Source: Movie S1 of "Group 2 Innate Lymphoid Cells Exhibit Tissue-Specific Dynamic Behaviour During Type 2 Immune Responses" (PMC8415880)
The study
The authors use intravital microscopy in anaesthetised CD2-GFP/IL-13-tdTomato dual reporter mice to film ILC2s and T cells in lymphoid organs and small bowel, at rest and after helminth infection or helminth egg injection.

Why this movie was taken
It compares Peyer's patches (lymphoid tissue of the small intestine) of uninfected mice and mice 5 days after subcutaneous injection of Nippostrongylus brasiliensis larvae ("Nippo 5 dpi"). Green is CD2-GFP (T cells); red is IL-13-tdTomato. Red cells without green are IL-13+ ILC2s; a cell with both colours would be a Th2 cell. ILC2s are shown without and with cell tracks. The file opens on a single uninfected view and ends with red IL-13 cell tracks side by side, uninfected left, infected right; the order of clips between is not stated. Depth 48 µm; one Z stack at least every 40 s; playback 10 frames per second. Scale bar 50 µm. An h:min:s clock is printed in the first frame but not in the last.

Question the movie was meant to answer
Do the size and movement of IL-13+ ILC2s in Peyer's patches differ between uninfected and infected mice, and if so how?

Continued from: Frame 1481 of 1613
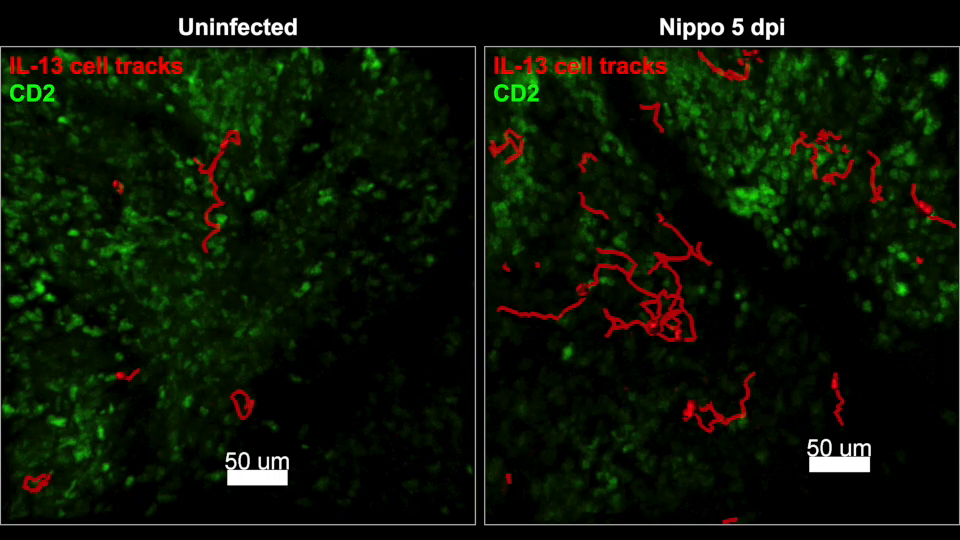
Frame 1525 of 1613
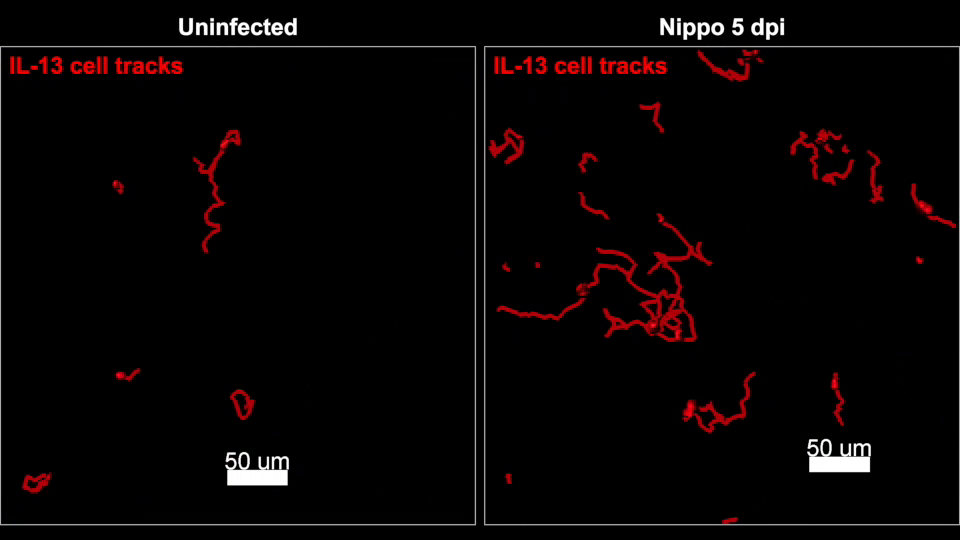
The ILC2 paths are unchanged here. The T-cell signal has been removed from both panels, which is a choice of display and not T-cell loss, and these are finished tracks, so no new movement is recorded. With the T cells gone, the resting patch still has only five tracks, so dense CD2-GFP signal was not hiding more mobile ILC2s there. The infected patch keeps its many winding paths on both sides of the channel; none crosses its upper part, although one short hook lies within it. This supports infection engaging more ILC2s in searching movement, probably through activation by alarm cytokines, although no such signal is measured.

The long line from the margin of the sparse side into the tangle is best read as separate cells' tracks meeting beside an ILC2 body, so its full length shouldn't be taken as one cell's range. Specks and short hooks among the long paths show that confinement persists during infection. Cell size can't be judged here.

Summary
Peyer's patches sample gut contents and expose T cells to antigen; ILC2s respond, in other work, to epithelial alarm cytokines and make IL-13 (PMC6539149). In the uninfected patch, few IL-13+ ILC2s are visible, mostly 7–10 µm across. Over about 45 minutes one crawls and turns along a path spanning about 105 µm, making a sustained run into the T-cell area at about 26–43 minutes. Four others stay within roughly 10–30 µm, although one of them circles at about 4 µm/min. One sits against a T cell for 11–12 minutes until the T cell pulls away.

In a separate patch at 5 days of infection, many ILC2s are larger and several crawl at once. One travels at least 100 µm in 26 minutes; another enters the dense T-cell area between about 16 and 24 minutes, and a large one leaves it between 32 and 40 minutes. Individual ILC2s run, pause, loop or leave the imaged depth, so activity passes between cells. Stationary landmarks argue against drift. Activation by alarm cytokines probably explains this change, but arrival of migratory inflammatory ILC2s, reported as the early cytokine producers at day 5 (PMC7390839), would also fit. No signal, IL-13 secretion or worm expulsion is measured.

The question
The movie answers for these two patches. Movement differs visibly: frames 441 and 1525 show one wide-ranging ILC2 and four confined ones in the uninfected patch, against many winding paths after infection (1293, 1525). The typical speed of a followed ILC2 stretch, measured over about two minutes, is about 4 µm/min in infection against 2 at rest. The fastest infected cells reach 6–7 µm/min; the resting patroller averages about 4, with faster runs near 5–6, so top speeds overlap and the clearest difference is how many cells move and range. Size is also greater: measured at half of peak brightness, large infected ILC2s cover about 55–100 µm² (roughly 8–11 µm across), against about 15–35 µm² (4–6.5 µm) at rest. Infected cells of similar brightness to resting ones still tend to be larger, and the grain of the T-cell signal is nearly the same in both patches, so brightness and optics do not explain it all. Shape and depth could still bias this. Broken tracks inflate cell number, and only one patch per condition is shown.

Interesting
First, several infected ILC2 paths overlap in a tangle about 70 µm wide in the T-cell-sparse area beside the channel, where ILC2s also come together and part again. This could mark a chemokine-rich or stromal niche; confidence is moderate for the overlap, low for a niche. Label stroma and chemokines, compare with simulated random paths, then block candidate receptors.

Second, one resting ILC2 roams as widely as many infected ones, and a second circles at the same pace. Infection may recruit more cells into an existing motile state, or bring in migratory ones, rather than create a new state; confidence is low, from two cells. Film more resting patches, link tracks in 3D, and block IL-25, IL-33 or S1P-dependent migration during infection.

Third, an ILC2 appears inside the upper channel at about 27–30 minutes of the infected clip (frames 976–1000) and reaches its dense T-cell border, yet none is followed all the way across. The channel could be a vessel, lymphatic or matrix-rich septum that ILC2s can enter; confidence is low from one cell. Label vessels and collagen, image deeper, and compare crossings with those expected by chance.

